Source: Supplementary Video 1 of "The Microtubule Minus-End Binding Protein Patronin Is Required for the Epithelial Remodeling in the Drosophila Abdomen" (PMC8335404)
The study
The authors film the abdominal epidermis of living Drosophila pupae, which contains histoblasts (diploid imaginal cells) and larval epidermal cells (LECs, polyploid). They test what the microtubule minus-end binding protein Patronin does in histoblasts during formation of the adult abdomen.

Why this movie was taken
It is part of the basic description of normal development, with no Patronin perturbation stated. The dorsal region of the third abdominal segment (A3) is filmed live at 24–29 h after puparium formation. Arm-GFP (green; Armadillo, the fly beta-catenin) marks adherens junctions and so outlines cells. Single panel, one colour. The methods describe confocal imaging in the apical plane with 7 µm z-stacks; how this movie was projected is not stated. The printed clock runs from 00:00 to 05:10 hr over 156 frames, so about 2 min per frame. Scale bar 25 µm.

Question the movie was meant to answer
How do the cells of the abdominal epidermis behave over these five hours, in position, shape, number and contacts with their neighbours?

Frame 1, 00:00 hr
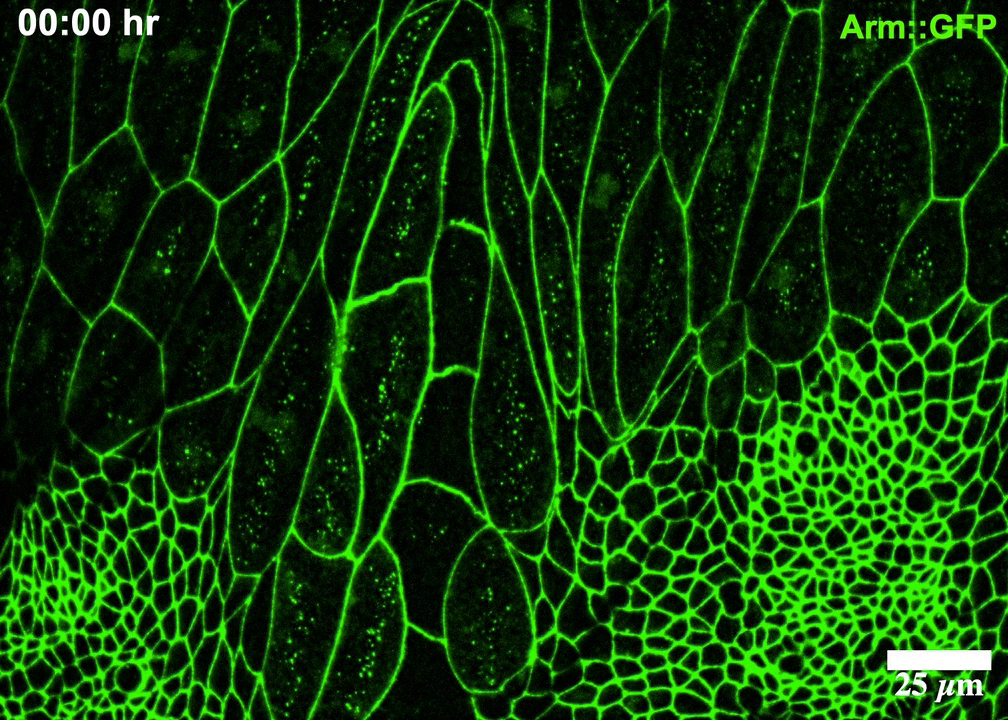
The pupal abdomen is replacing its skin while keeping it sealed. Two epithelial populations share one sheet: polyploid larval epidermal cells (LECs), which served the larva and will be lost, and small diploid histoblasts, which build the adult epidermis. From other work, histoblasts first divide rapidly without growing, then their nests expand over the surface while LECs constrict apically, leave the sheet basally and die. Armadillo links E-cadherin to actin through alpha-catenin, so Arm-GFP outlines the junctions where the two populations must exchange neighbours without opening gaps. The movie asks how unperturbed cells move, reshape, divide and remodel contacts over five hours.

At this moment replacement is well under way but far from complete. Two histoblast nests of tightly packed cells a few micrometres wide confront LECs that are tens of micrometres across, some near 100 µm long. A column of LECs still separates the nests, perhaps at a segment or compartment border, and LECs fill the territory ahead of them, probably toward the dorsal midline. Histoblasts at the nest margins have broader apices than those in the crowded cores, and a few larger, rounded cells inside are probably entering mitosis. LECs also carry cytoplasmic Armadillo puncta, possibly endocytosed junctional material. One frame cannot show movement or LEC loss.

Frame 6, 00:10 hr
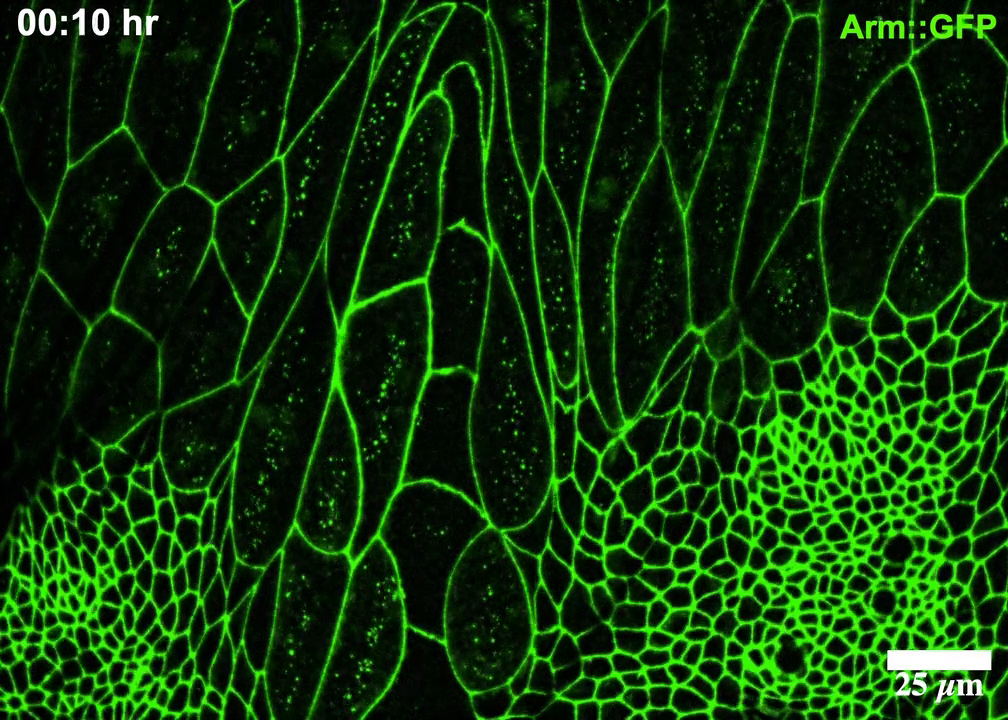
Histoblasts are dividing inside the nests while LECs at the nest margins begin to give up surface. In the larger nest, a rounded core cell narrows across its middle within about four minutes and is then replaced by smaller profiles, while other cells nearby swell and round up. This supports the earlier reading of mitotic entry: cortical actomyosin probably rounds the apex before a cytokinetic ring splits it. Junctional Armadillo stays continuous around these cells, consistent with division without loss of adhesion.

At the larger nest's leading edge, a small, diffusely labelled cell, probably an LEC, loses roughly a third of its apical area, from about 120 to 80 µm², and its junctions draw toward one another. Ahead of the smaller nest, an oval LEC about 24 by 36 µm also begins to shrink. Apical constriction, the known prelude to LEC extrusion, is the likely cause, although crowding by neighbours could contribute. Both cells remain in the sheet. Most other LECs keep their shapes and contacts. The nests already creep into larval territory: the LEC tip wedged into the larger nest retreats 1–2 µm, and the nest cores shift by a similar amount.

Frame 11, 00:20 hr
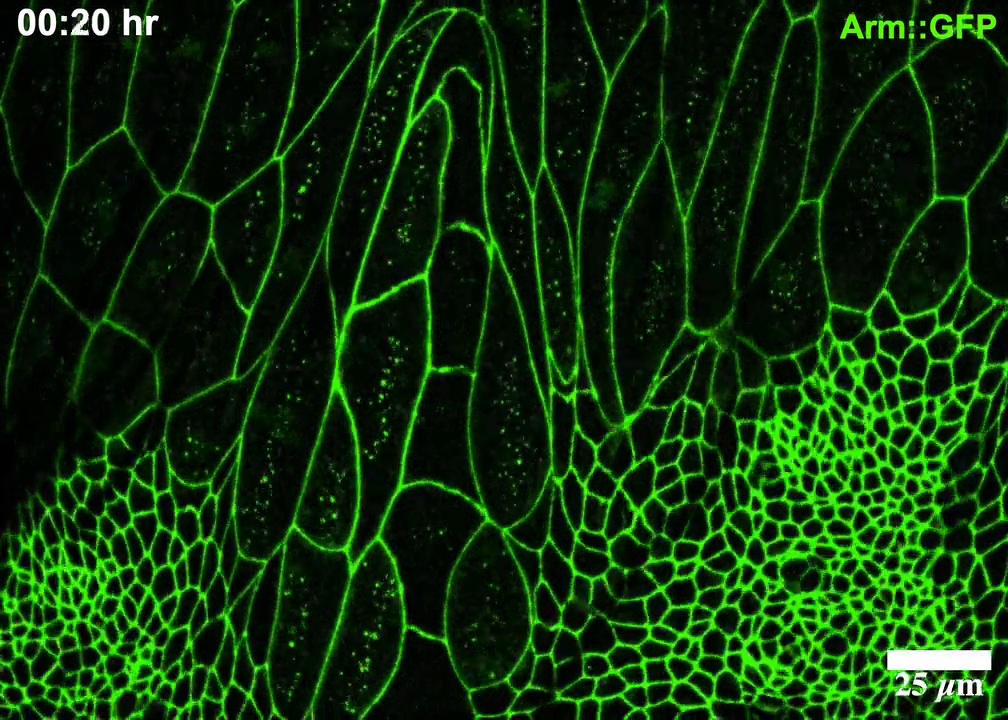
Two LECs at the nest margins are now constricting. The small cell at the larger nest's leading edge is close to losing its apical surface: it has shrunk steadily from roughly 10 µm across to a diffusely labelled patch of about 5 µm or less, and neighbouring junctions converge on it like spokes. The histoblasts behind it have become wedges stretched toward that point. This strengthens the case for active constriction, probably by medial or junctional actomyosin pulling the adherens junctions inward, since passive crowding should not draw neighbours into a rosette. Its LEC identity is still an inference. Ahead of the smaller nest, the oval LEC is reduced to about 20 by 29 µm, and small histoblasts fill in along its near edge. The junctions stay joined, so the sheet remains sealed. Basal departure and death are not visible in this apical view.

In the larger nest's core, the rounded cells seen ten minutes ago have given way to smaller profiles, consistent with completed divisions, while other cells enlarge and round up elsewhere. Mitoses are therefore scattered and asynchronous. Both nests gain another 1–2 µm, and most other LECs barely change.

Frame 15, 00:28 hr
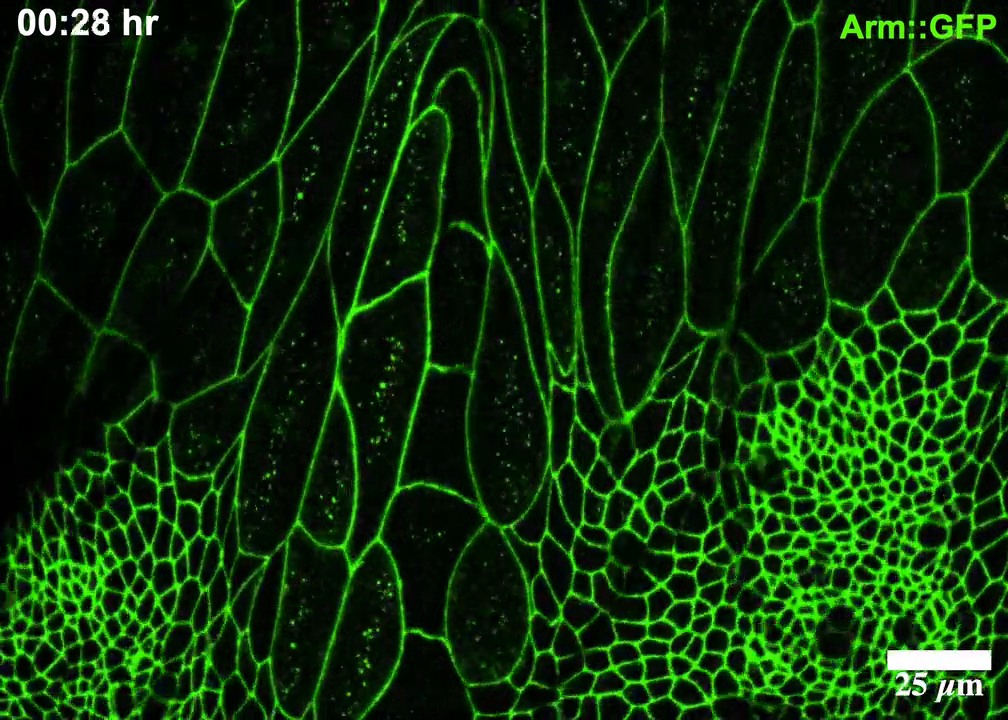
Histoblasts keep dividing while LECs at the margins lose ground. In the larger nest's core, a rounded histoblast that already had a faint partition at 00:20 resolves into smaller profiles within about eight minutes, the pace expected of cytokinesis. Close by, another cell swells from roughly 5 to 8 µm across and rounds up, and a further rounded cell persists in the looser region toward the LEC column. Neighbours bend around these cells while Arm-GFP junctions stay joined, so mitosis deforms the sheet locally without opening it.

At the larger nest's leading edge, the shrinking presumed LEC no longer shows an open apex: its junctions meet in a diffusely labelled point where histoblasts now touch the next row of LECs. Just behind that point lies a second diffusely labelled cell, about 6 by 15 µm, which is also narrowing; its identity is unclear. Ahead of the smaller nest, the oval LEC continues down to about 18 by 23 µm, with histoblasts taking over its former near edge. The large LECs farther away keep their contacts. The fronts gain roughly 1–2 µm, so displacement is slow but continuous.

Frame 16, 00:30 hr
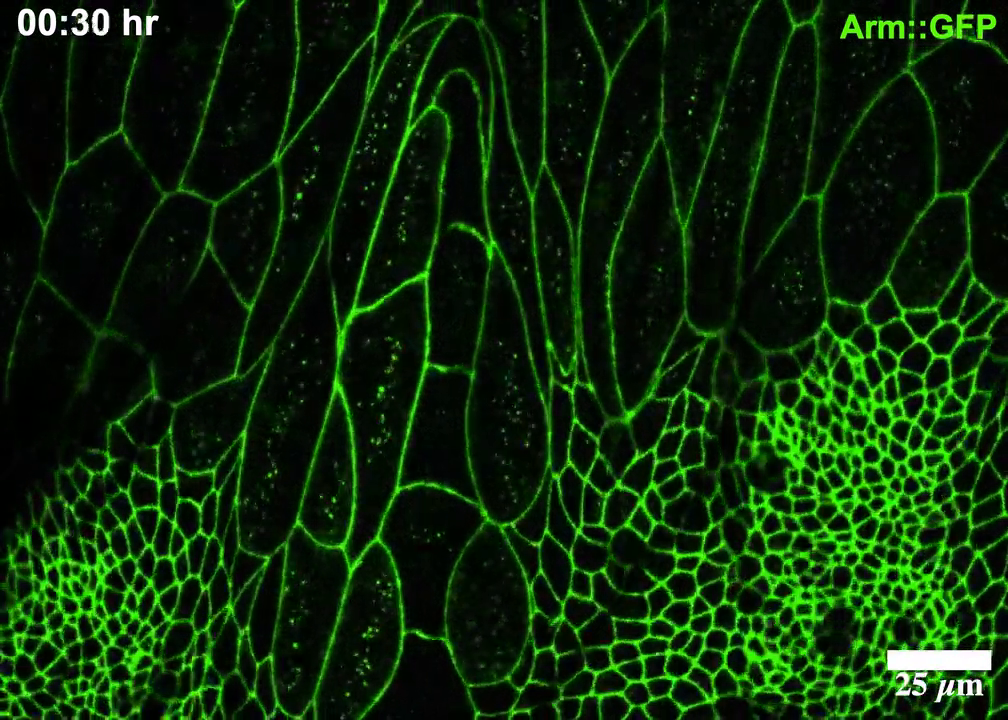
Over these two minutes the histoblasts keep cycling while the tissue layout holds. In the larger nest, one rounded core histoblast, about 7–8 µm across at 00:28, loses its circular outline and becomes a flatter profile beside a small, diffusely labelled one. A change this fast fits the start of cytokinesis, when a contractile actomyosin ring probably draws in the cortex and the neighbours' junctions with it. A single interval cannot exclude the apex shifting relative to the imaged plane, so two daughters are not yet established. The rounded cell in the looser region toward the LEC column stays large with no resolved division.

At the larger nest's leading edge, the presumed LEC remains a diffuse point with no open apex, and the second diffusely labelled cell behind it keeps its outline. The oval LEC ahead of the smaller nest changes too little to measure. The other large LECs keep their outlines and contacts, and the nest margins do not measurably advance in so short a time.

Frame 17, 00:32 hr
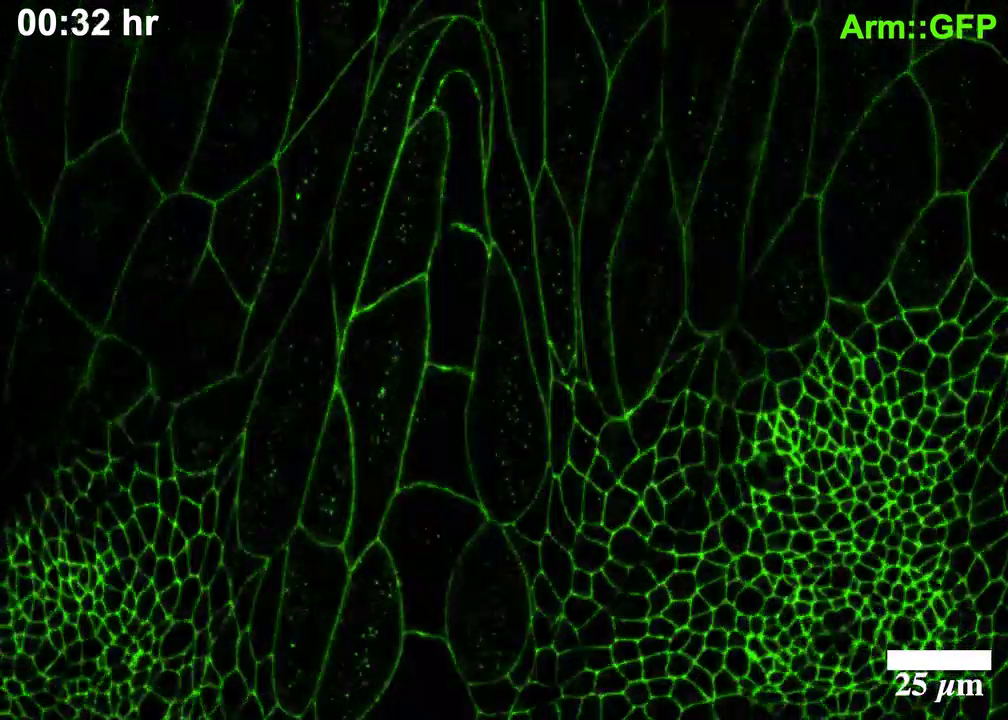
The epidermis holds its arrangement over these two minutes: histoblasts and LECs keep essentially the same neighbours, and neither nest advances measurably. Arm-GFP looks thinner and dimmer along histoblast and LEC junctions alike, as well as in the LEC puncta. Such a simultaneous drop more likely reflects imaging or focus than adhesion loss, particularly as cell outlines stay joined and do not recoil.

In the larger nest, the rounded histoblast toward the LEC column remains broad and undivided, and a neighbour also keeps a smooth, rounded outline. Both are probably still before cytokinesis, although shape alone cannot establish mitotic stage. The core shows no clear new pair of daughters, so the division suspected at 00:30 remains unconfirmed.

At the larger nest's leading edge, the place where the presumed LEC closed is now a junction between histoblasts and the next LECs, with a little diffuse label left. The second diffusely labelled cell, about 6 by 14 µm, lies behind it. Ahead of the smaller nest, the constricting oval LEC still has an open apex of roughly 17 by 22 µm, about two thirds of its starting width.

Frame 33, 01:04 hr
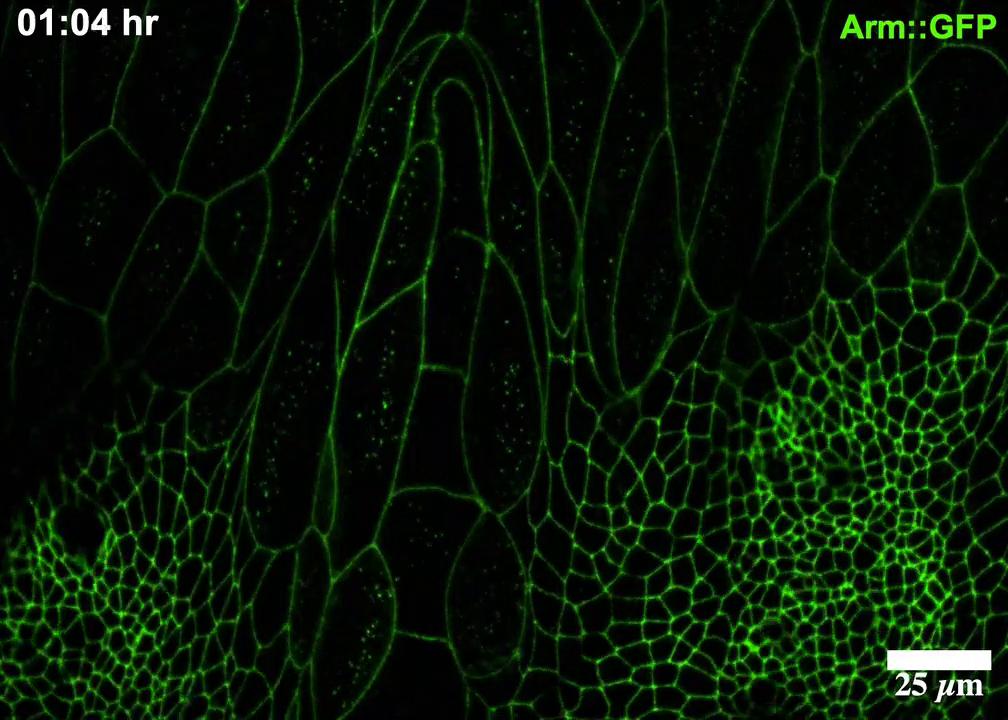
LECs are now leaving ahead of and between the steadily advancing nests. Ahead of the smaller nest, the oval LEC shrinks to about 14 µm across by 00:40 and loses its open apex by about 00:50. From about 00:36 its former neighbours separate along a new junction that grows to roughly 10 µm, so LECs exchange contacts as it closes, though its lower margin is out of focus.

Both nests gain about 5 µm in these 32 minutes, much as in the previous half hour, while mid-column junctions hardly move, which argues against drift of the whole sheet.

In the column, two LECs beside the smaller nest lose apical width: one narrows from a broad wedge to a sliver, and the other roughly halves. A tapered LEC above them withdraws its tip by about 9 µm. Active constriction is likely, though pressure from histoblasts could contribute.

Two rounded histoblasts divide asynchronously: one elongates at 00:48 and resolves by 00:54; the other elongates at 00:58 and resolves by about 01:02. The second diffusely labelled cell at the larger nest's edge shrinks to about 5 µm. A dark patch opening in the smaller nest is probably surface leaving the imaged plane.

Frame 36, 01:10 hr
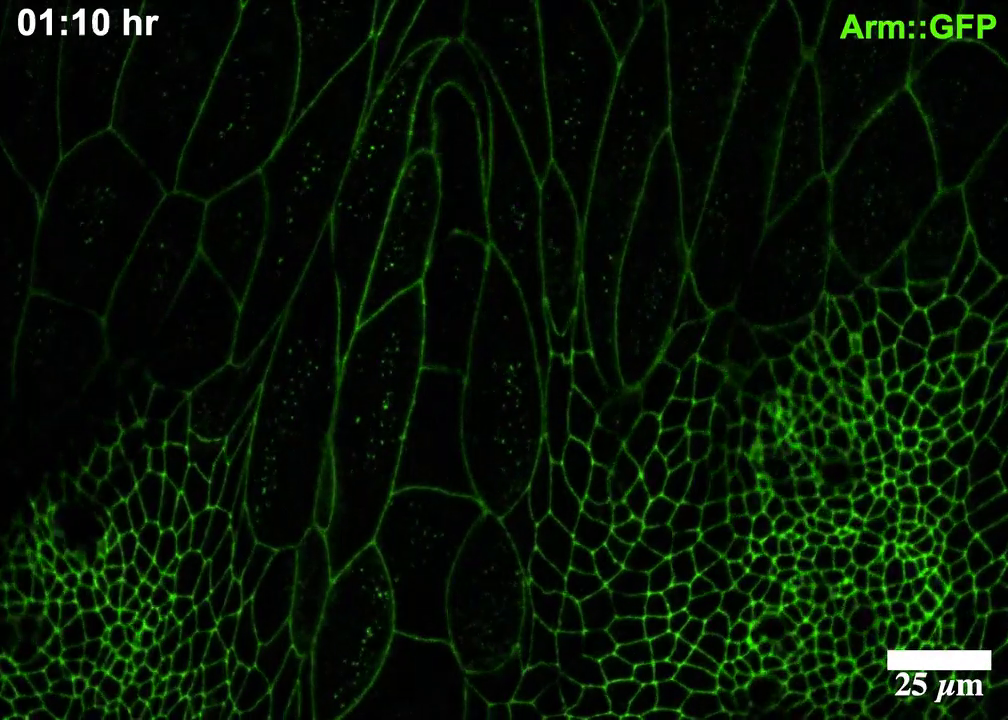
The sheet's neighbour arrangement holds over these six minutes while darker areas in the nests need interpreting. A patch in the larger nest that was already dim at 01:04 becomes a dark area about 8 µm across, with blurred Arm-GFP junctions around it; its roundish shape and its size, like those of the dividing cells seen earlier, suggest a histoblast rounding up for mitosis, although local curvature cannot be excluded. The dark patch in the smaller nest is wider and persists. Cells bordering either patch do not recoil or stretch into a wound-like rosette, which argues against a torn sheet, though Arm-GFP alone cannot exclude a gap. In the smaller nest, histoblasts adding apices faster than the nest spreads could be buckling the surface out of the imaged plane.

The fronts and the narrowed LECs beside the smaller nest scarcely change. The second diffusely labelled cell at the larger nest's edge remains a patch about 5 µm across, still open. Expansion at this pace, near 1 µm in six minutes, is at the limit of what the frames can show.

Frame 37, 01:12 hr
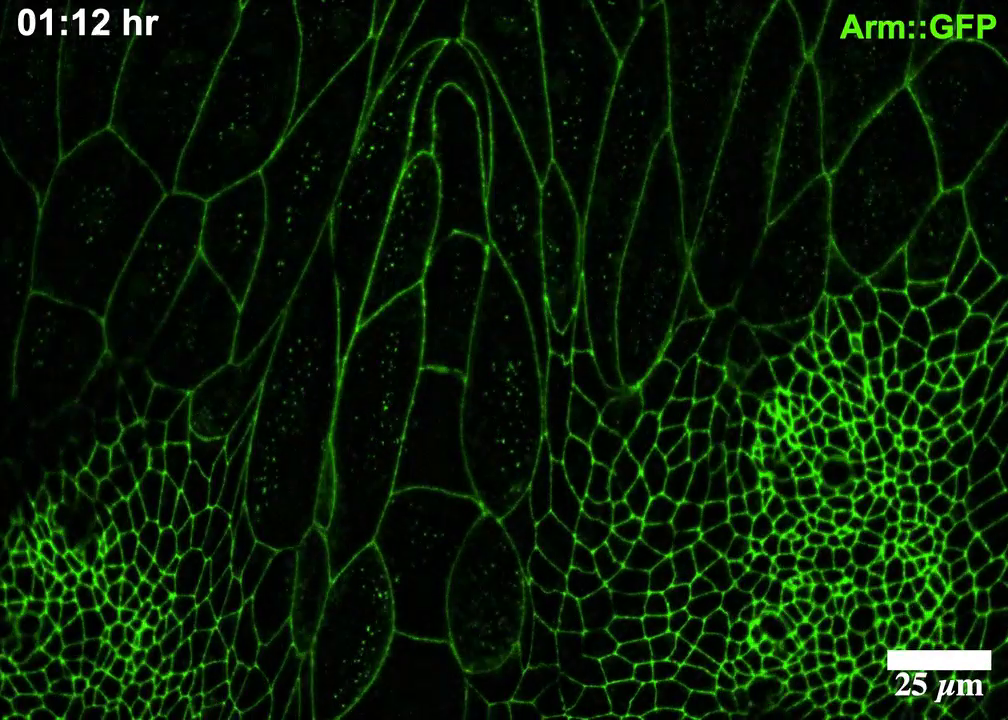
The sheet's organisation does not measurably change over these two minutes, but the larger nest's core can now be read as intact epithelium containing mitotic cells. The dark area there is a rounded histoblast about 8 µm across, with a smooth Arm-GFP outline joined to its small neighbours. Two other rounded histoblasts, each about 7 µm across, lie deeper in the core. None has a resolved partition, so all are probably before cytokinesis, with cortical actomyosin holding them round while neighbours bend around them.

Arm-GFP sharpens across histoblasts, LEC junctions and LEC puncta alike, which points to recovered focus rather than new adhesion. In the smaller nest, faint junctions now show around the shrunken dark patch, which weakens the case for a gap there.

The fronts, the narrowed LECs and the small diffusely labelled cell at the larger nest's edge stay in place, so extrusion has not visibly progressed.

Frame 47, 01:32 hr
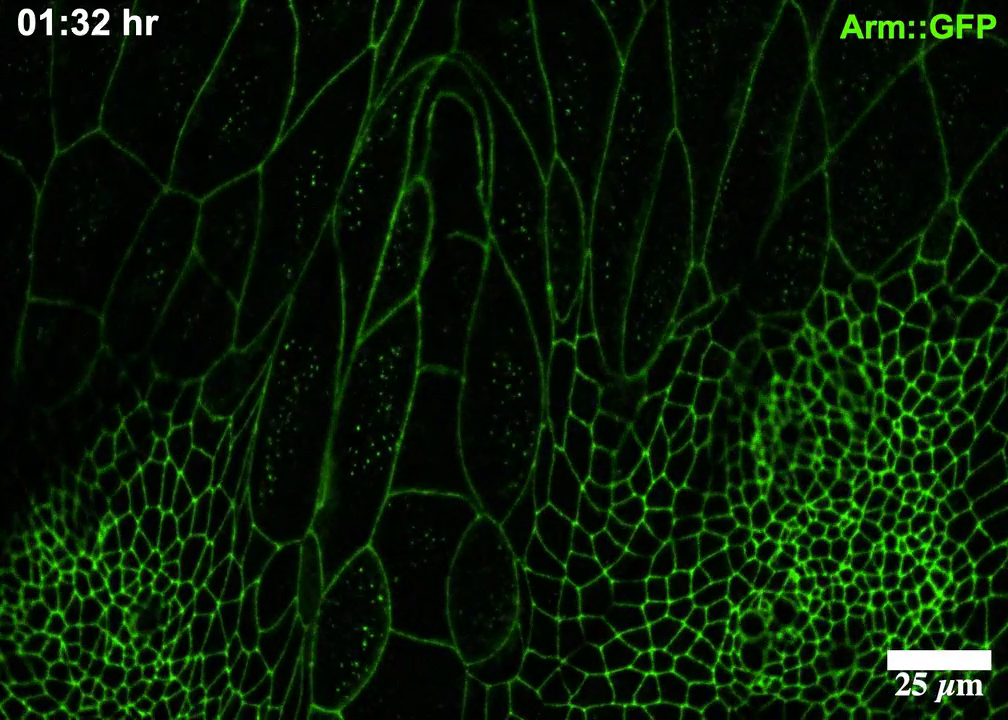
LECs in the column and ahead of the larger nest are giving up apical surface together. Beside the smaller nest, the LEC already reduced to a sliver loses its remaining open apex, and its two side junctions merge into one diffuse Arm-GFP streak. Its neighbour just below shortens and narrows to about 5 µm. Farther up, the tapered tip of another LEC withdraws steadily by about 7 µm. At the far end of the larger nest's front, a punctate LEC about 14 by 24 µm at 01:04 is down to roughly 7 by 15 µm, and its puncta give way to diffuse label. A slender LEC ahead of that nest is shrinking too. Actomyosin constriction probably drives these changes; basal exit is not visible. The small diffuse cell at the larger nest's edge has become a streak.

The larger nest advances slowly: the LEC tip wedged into it retreats about 2–4 µm. Deep in its core, a histoblast round at 01:12 gives way to smaller profiles by 01:18, consistent with division, and other rounded cells occupy that area by 01:32.

Small cells now fill the smaller nest's former dark patch, so a lasting tear there is unlikely.

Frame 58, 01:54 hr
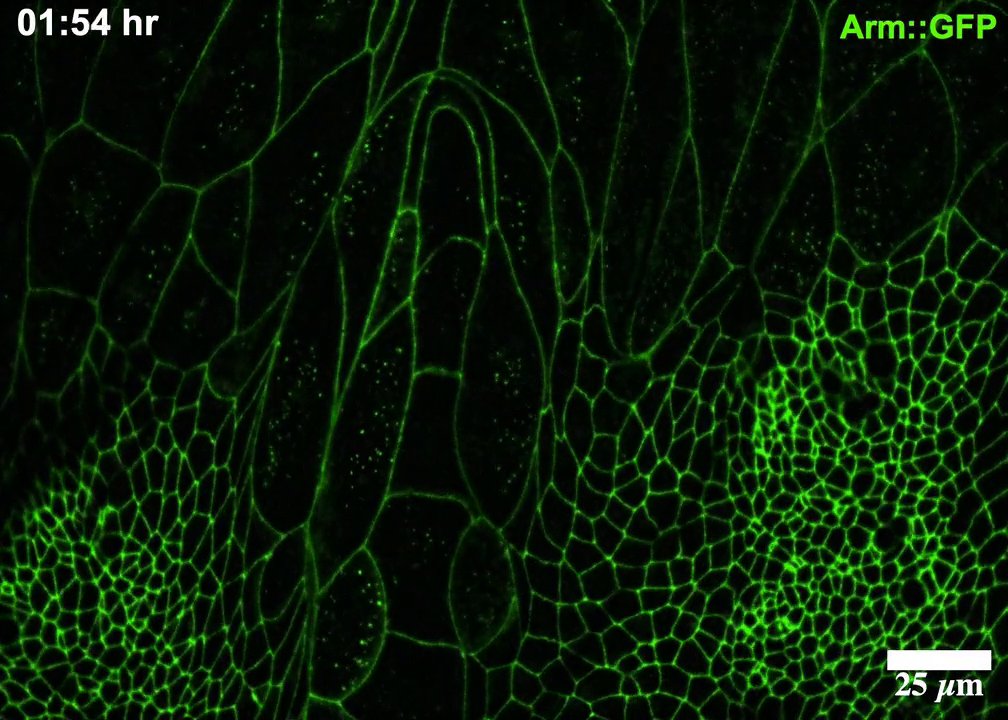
LEC removal now proceeds at several sites. In the column, the diffuse Arm-GFP streak left by the collapsed LEC thins into a single sharper junction, as expected if its neighbours have sealed against each other, though basal exit remains unseen. The LEC just below it, about 5 µm wide at 01:32, closes to a streak. Higher up, the tapered LEC tip withdraws a further 7 µm or so.

At the far end of the larger nest's front, the punctate LEC collapses from about 7 by 15 µm to a sliver some 2 µm wide, with histoblast and LEC junctions gathering at its corners. Ahead of the same nest, the slender LEC shrinks from about 12 by 28 to 4 by 10 µm. Loss is therefore staggered, probably through cell-by-cell actomyosin constriction.

The larger nest gains 3–5 µm along its front, including the far end where the LEC is closing. Histoblasts keep dividing: one round at 01:36 becomes smaller profiles by 01:44, while another swells to about 8 µm near the leading margin. The core's flank, blurred at 01:32, resolves within four minutes into intact small cells, so that blur was focus or curvature.

